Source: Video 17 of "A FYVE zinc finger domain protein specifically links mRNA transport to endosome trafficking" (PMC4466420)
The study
The authors work with hyphae of the corn pathogen U. maydis, laboratory strain AB33, in which hyphal growth is induced by switching the nitrogen source. They delete or mutate the gene for Upa1, a protein with a predicted lipid-binding FYVE domain, and use live imaging to test what it does in hyphae.

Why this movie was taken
It films a hypha of a upa1 deletion strain (upa1Δ) expressing Rrm4-Gfp. Rrm4 is an RNA-binding protein that earlier work found on endosomes moving along microtubules in both directions in wild-type hyphae. A separate movie shows Rrm4-Gfp in a strain with Upa1. Single panel, one fluorescence channel, displayed inverted, so Gfp signal is dark on a light background. 150 frames, 150 ms exposure each; the printed clock is in seconds and runs from 0 to 22.35 s. Scale bar 10 µm.

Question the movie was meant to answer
How is Rrm4-Gfp distributed, and how do its signals behave over time, in a hypha without Upa1?

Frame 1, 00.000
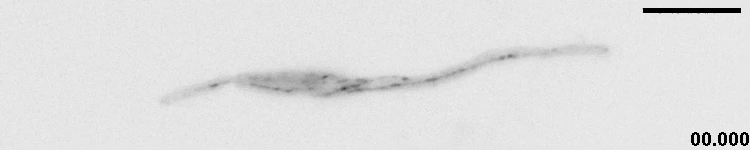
Rrm4 is an RNA-binding protein that, in wild-type hyphae, rides on early endosomes. Earlier work showed that kinesin-3 carries these endosomes toward microtubule plus ends and dynein carries them back, distributing mRNAs, including septin transcripts, along the hypha and supporting polar growth. Rrm4 must somehow be held on the endosome. Upa1, whose FYVE domain is predicted to bind the endosomal lipid PI3P, is a candidate for that link. Here it is deleted, so the test is whether Rrm4-Gfp still shuttles, stays on static structures or disperses in the cytosol.

The hypha, roughly 45 µm long, has a swollen middle, probably the original yeast-like cell body, with a longer and a shorter extension. That two-ended shape fits the bipolar growth that loss of Rrm4 or Upa1 causes, where wild-type hyphae grow at one tip (PMC9249222). Rrm4-Gfp is not wholly dispersed: a cytoplasmic haze fills the cell body, but the protein also concentrates in spots and in elongated streaks along the hyphal axis, most densely where the body narrows into the longer extension. Both ends hold mostly faint, diffuse signal. The streaks could be Rrm4 lying along microtubule bundles, rows of endosomes, or particles blurred by moving during the 150 ms exposure. Paler patches in the body may be vacuoles excluding the protein. A single frame cannot show whether anything moves; persistence of these streaks will be the first clue.

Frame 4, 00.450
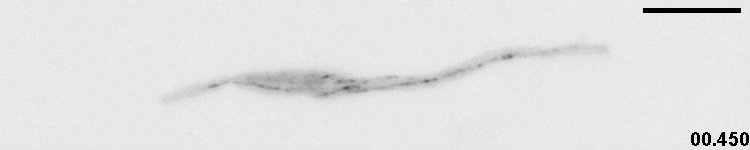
Rrm4-Gfp already shows two behaviours. Some of it stays put: the spot on the flank of the cell body, the dense one at the neck of the longer extension and the one near the outer bend shift by no more than a few tenths of a micrometre in 0.45 s. Early endosomes in wild-type hyphae typically run at about 2 µm/s, so a running one would have gone nearly 1 µm. This makes exposure blur an unlikely explanation for the persistent streaks.

Elsewhere Rrm4 moves directionally. On the lower strand beyond the neck, a streak advances about 1.2 µm outward, near 2.5 µm/s, while the bright spot ahead of it, midway along the longer extension, slips about 0.7 µm toward the cell body. The two approach each other along one line, so neither drift of the hypha nor one rigid moving filament explains both; motor-driven cargos could. Because moving and resting signals keep to the same lines, Rrm4 is probably associated with an axial scaffold, plausibly microtubule bundles, and paused endosomes remain possible among the resting spots.

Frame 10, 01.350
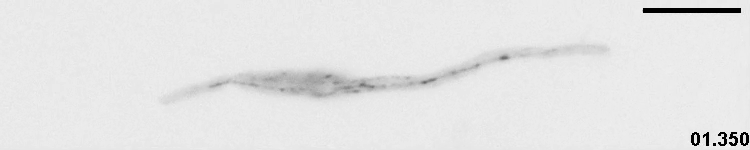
More Rrm4-Gfp sets off along the hypha, in both directions. The dense cluster where the cell body narrows barely moves at first, then advances into the longer extension, covering a little over 2 µm by 1.35 s and speeding past 2 µm/s after 0.9 s. The streak beside it, nearer the cell edge, hardly shifts, so drift of the whole hypha cannot explain this. Farther along, the outgoing streak and the incoming spot meet at about 0.8 s, flare where they overlap, and the combined signal then shifts outward again. On the thin upper strand, a faint bead runs the other way, nearly 2 µm toward the cell body.

These speeds suit motor transport, so some Rrm4 probably still rides endosomes without Upa1. The cluster travels as an elongated group, however, and Rrm4 could also be bound to sliding or bending microtubule bundles; motor-driven bending of microtubules is known in U. maydis (PMC4895713). Neighbouring signals moving toward and past each other are harder to explain with a single bundle.

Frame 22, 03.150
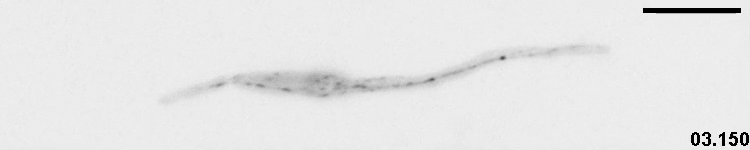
Rrm4 from the neck keeps travelling, the clearest directed transport so far. The patch reaches about 4 µm from its starting place near 2 s and stretches; its leading part continues outward at about 2 µm/s, while trailing signal turns back from about 2.2 s and runs nearly 2 µm toward the cell body. In the cell body, beside the pale zone, a spot travels toward the shorter extension from about 1.95 s, first near 1.6 µm/s and then more slowly, reaching about 1.4 µm by 3.15 s. Opposite runs at motor speed fit bidirectional transport better than one sliding bundle.

The outer spot in the longer extension also comes apart: one part slips about 2 µm toward the cell body by 2.1 s while another stays behind, then it moves back and a single compact spot re-forms near the old position.

Other Rrm4 keeps to its tracks. The streak on the upper flank changes length without leaving, signal along the lower edge condenses, and the strands at the neck rearrange, as Rrm4 on bending or shifting microtubule bundles probably would. The streaks skirt the pale zone, which might be the nucleus rather than a vacuole. So without Upa1, processive motion persists alongside Rrm4 that stays on its tracks.

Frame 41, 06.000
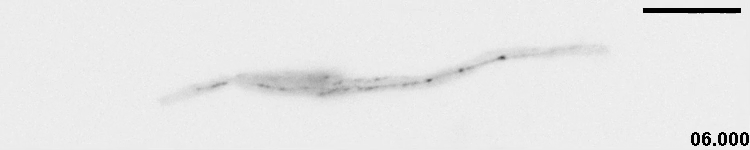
Rrm4 now outlines what look like flexible filaments, which strengthens the microtubule reading. Around 4.5 s, Rrm4-Gfp traces a curve from the lower flank of the cell body, around the pale zone and into the neck. By 5.55 s it forms a nearly continuous, gently arched line several micrometres long, which looks straighter and beaded again at 6.0 s. Separate endosomes would be unlikely to line up so smoothly, though a row of them blurred within one exposure remains possible. In later work, Rrm4 lacking its Upa1 link stained filaments that disappeared with a microtubule drug (PMC9249222).

Other Rrm4 travels. The patch from the neck reaches the inner spot of the longer extension at about 3.75 s, roughly 8 µm from where it set out, and the spot brightens as they merge. From about 5 s, a bead leaves the far side of that spot and moves nearly 2.5 µm outward at about 3 µm/s, then settles between the two main spots. In the cell body, a patch runs almost 3 µm toward the shorter extension between 4.65 and 5.85 s. The spot above the pale zone stays, and the outer spot moves only about 1 µm outward and partly back. Merging and parting of signals suggests separate cargos sharing one track, next to Rrm4 bound to the filaments.

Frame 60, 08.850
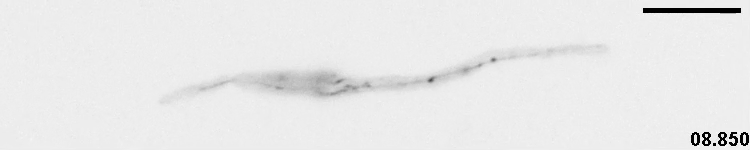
Rrm4 runs along the lower flank of the cell body: between about 6.3 and 8.1 s an elongated patch travels over 5 µm toward the neck, close to 3 µm/s, and stops where the axial strands gather. A run this long and steady fits a motor-driven cargo, although Rrm4 on a short sliding microtubule could look alike.

In the longer extension, the outer spot moves about 1.7 µm back toward the cell body from 6.0 s, fastest at about 2 µm/s, and then rests. At about 6.7 s it sheds a weaker bead that continues inward another 1.5 µm while the main spot stays. After 8.25 s both shift outward by somewhat under 1 µm. That last step looks coupled, as if both sat on one bundle, but the earlier separation shows that they can move independently. The bead midway between the main spots meanwhile runs about 3 µm inward and joins the inner spot, which itself only drifts outward and back.

At the neck, Rrm4 streaks end up curved and fork-like, as bending bundles would probably look. Without Upa1, Rrm4 therefore still makes runs of several micrometres, while much of it remains on filament-like tracks.

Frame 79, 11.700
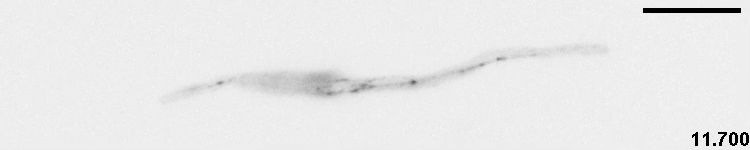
A second Rrm4 run follows on the same side of the cell body. A streak that had been creeping along the lower flank covers nearly 4 µm toward the neck between about 9 and 11 s, averaging close to 2 µm/s and fastest just after 9.3 s, then stops where the axial strands gather. Motor-driven endosomes could do this, but the streak is elongated, with weaker signal ahead of it that seems to advance too, as Rrm4 on a sliding microtubule bundle also might.

In the longer extension, the weaker bead that had split off inward runs about 1.5 µm outward again and rejoins the nearly stationary outer spot at about 9.6 s. The inner spot moves about 1.7 µm the other way, toward the cell body, mostly between 9.3 and 10.2 s, then creeps. These opposite displacements, and the closing gap between bead and outer spot, rule out whole-cell drift or one rigid bundle. Independent cargos explain them most simply, though separate sliding bundles remain possible.

The upper neck streak stays near its place, then thins by 11.7 s. Without Upa1, Rrm4 keeps directed movement, though its carrier remains unmarked here.

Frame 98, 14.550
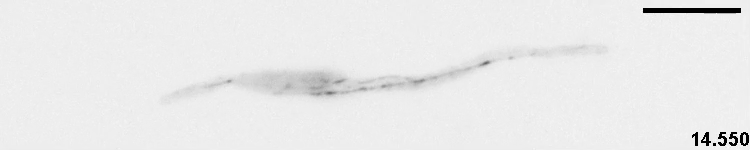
Rrm4 now lies along threads several micrometres long, the clearest sign so far that much of it decorates microtubule bundles. By 12.6 s the separate streaks on the lower flank of the cell body have become a nearly continuous, smooth line into the neck, about 4 µm long, which persists to 14.55 s. A thinner second strand runs above it. Part of the thread's spread comes from movement: a dense patch at its cell-body end slides over 2 µm backward between about 12.45 and 13.35 s, near 2.4 µm/s, and a fainter spot in the cell body runs the same way over a similar distance just before.

Other Rrm4 moves outward. A dense patch advances about 1.2 µm out of the neck by 12.6 s; another, or the same one returned, moves outward over 2 µm between 13.2 and 14.55 s. In the longer extension, the outer spot slips roughly 1.3 µm inward after 13.65 s, merges with a weaker spot that had not moved, and brightens. From the distal side, a bead runs about 2 µm inward between 12.9 and 13.95 s. One spot moving into a resting neighbour argues against a rigid bundle carrying both.

The shorter extension's spot shifts about 1 µm toward the cell body, then stops. The upper neck streak condenses near its place, so its earlier thinning was not loss. Without Upa1, filament-bound and travelling Rrm4 coexist.

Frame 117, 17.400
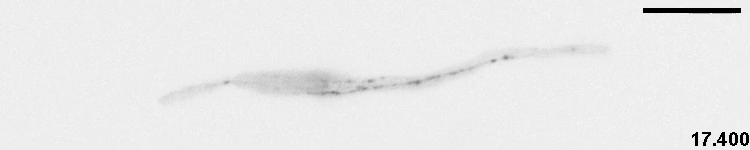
Rrm4 converges on the inner spot of the longer extension from both sides. A patch that had left the neck continues nearly 3 µm outward and reaches it by about 15.6 s, while from 15.3 s a weak bead runs over 3 µm inward from beyond it, near 3 µm/s, arriving at about 16.2 s; the spot brightens briefly at 16.35 s. Opposite runs ending together in one place fit separate motor-driven cargos on a shared track better than a common bundle movement. The inner spot then slips about 1.5 µm toward the cell body by 17.4 s.

The merged outer spot comes apart. Its leading part moves out from about 15.9 s, covering some 2 µm by 17.25 s, and the trailing part follows only about half a second later and half as far, leaving two spots about 1.2 µm apart. The staggered start again suggests two cargos, though a flexing bundle could contribute. The shorter extension's spot stays put, so this is not whole-cell drift.

The upper neck streak condenses by 15.0 s, then weakens and creeps outward; ahead of it a small bead moves outward about 1 µm from 16.5 s. On the lower flank, Rrm4 keeps to its thread, probably bound to microtubules.

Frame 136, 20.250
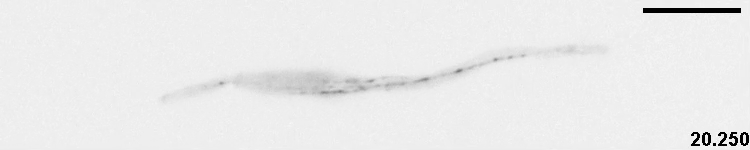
Rrm4 now makes one of its clearest runs. After slipping slightly inward, the inner spot in the longer extension turns at about 17.85 s and advances outward by more than 5 µm by 20.25 s, at roughly 2.3 µm/s, leaving some signal behind where it had rested. Ahead of it, a weaker bead makes a similar outward run of over 3.5 µm between 17.4 and 19.5 s, up to the paired outer spots. That pair barely shifts, and Rrm4 on the neck tracks mostly holds position. One sliding bundle would have carried its neighbours along, so these runs favour motor-driven cargo, probably endosomes still bearing some Rrm4. A separately sliding short microtubule remains possible.

The rest behaves like Rrm4 on stable filaments: the lower flank thread persists, and the upper neck streak stays within a few tenths of a micrometre. A third bead collects beyond the outer pair and creeps outward. The shorter extension's spot shifts about half a micrometre away from the cell body. Without Upa1, transport looks infrequent rather than abolished, in line with later reports of residual Rrm4 motility on shuttling endosomes in upa1Δ hyphae (PMC9249222).

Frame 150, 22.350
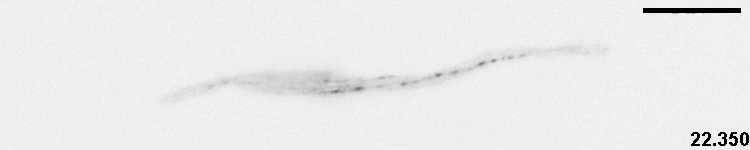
The long Rrm4 run is ending. The inner spot in the longer extension continues outward about 1.2 µm by 21.0 s, then slows, covering roughly another 1 µm by 22.35 s. That makes over 7 µm since it turned, with its neighbours at rest for most of the way, so the run itself still reads as an independent cargo.

A different, slower movement begins after about 20.4 s: the spot behind it, a fainter bead nearer the neck, the upper neck streak and a dense patch on the lower flank thread all shift 1-2 µm outward, at somewhat under 1 µm/s. This partly shared creep fits Rrm4 on sliding or flexing microtubule bundles, although several cargos could coincide. The outer beads barely move, so the inner spot closes on them and together they form a row. The shorter extension's spot loses about half its contrast in 2 s, more than general bleaching explains, so Rrm4 is probably released or leaves focus.

Over 22 s without Upa1, much Rrm4 decorates filament-like tracks, while a smaller part makes runs of several micrometres in both directions. Upa1 therefore probably helps hold Rrm4 on shuttling endosomes; a microtubule or endosome marker would be needed to confirm the carrier.

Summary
In wild-type hyphae, earlier work showed Rrm4 riding on early endosomes that kinesin-3 and dynein move along microtubules, distributing mRNAs. Here Upa1, a candidate link between Rrm4 and the endosome, is missing, and the hypha has two extensions, as in the bipolar growth known for this mutant (PMC9249222). Rrm4-Gfp concentrates in spots and axial streaks above a cytosolic haze, densest where the cell body narrows into the longer extension.

Two behaviours coexist. Much Rrm4 keeps to its lines and moves little; from about 4.5 s, and most clearly from 12.6 s, it traces smooth, flexible threads, probably microtubule bundles. A smaller part makes directed runs, mostly at 2-3 µm/s: about 8 µm from the neck by 3.75 s, over 5 µm along the lower flank at 6.3-8.1 s, nearly 4 µm there at 9-11 s, and over 6 µm outward at 17.85-21 s. Others run toward the cell body (2-3 s, 6-8.7 s, 15.3-16.2 s). Moving signals meet, brighten and part, which suggests separate cargos on shared tracks. Slower, partly shared shifts, as after 20.4 s, suggest sliding or bending bundles instead. The hypha itself shows no clear growth over 22 s.

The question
Without Upa1, Rrm4-Gfp is partly cytosolic, partly on filament-like streaks, and partly in spots that still make bidirectional runs. The movie answers the question well for distribution: streaks and spots at 0 s, curved strands at the neck at 8.85 s, a lower flank thread at 17.4 s. Behaviour is clear too, from the persistent tracks and the runs at 1-3.75, 6.3-8.1 and 17.85-21 s. Compared with the paper's movie of Rrm4-Gfp in a strain with Upa1, which shows spots criss-crossing the hypha and no threads, steady long runs are several-fold rarer here and far more signal is static. Rab5a-Gfp endosomes still shuttle in the paper's upa1Δ movie, so lost attachment of Rrm4 is likelier than stalled endosomes. The carrier of the remaining runs is not marked here; later work reports both microtubule-dependent filament staining and residual motility of Rrm4 on endosomes when the Upa1 link is lost (PMC9249222). One hypha per strain cannot show how general the loss is.

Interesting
1. Rrm4 signals converge from opposite sides, brighten and separate (0.8 s, 3.75 s, 16.35 s), whereas others creep together more slowly (after 20.4 s). The first may be residual endosome cargo, the second Rrm4 on moving bundles. Moderate confidence. Test: image Rrm4-Gfp with red-labelled tubulin or Rab5a, then inactivate dynein or kinesin-3 conditionally.

2. At 22.35 s, Rrm4 forms a row of five beads over roughly 4-5 µm near the outer bend. Two came from one spot that split at about 16 s, one crept in distally after about 18 s, and the innermost made the long run. Endosomes carrying Rrm4 could be pausing there, or Rrm4 could cluster at preferred sites on a bundle. Low confidence. Test: two-colour imaging with tubulin and Rab5a, and repeat with RNA-binding mutants of Rrm4.

3. Both outer ends stay mostly faint and diffuse, although small spots appear and one bead runs inward from there (13-14 s). Delivery toward the tips may be poor without Upa1, or bundles may be sparse or out of focus there. Low confidence. Test: compare Rrm4 profiles and mRNA distribution in wild-type, upa1Δ and complemented hyphae, using z-stacks.

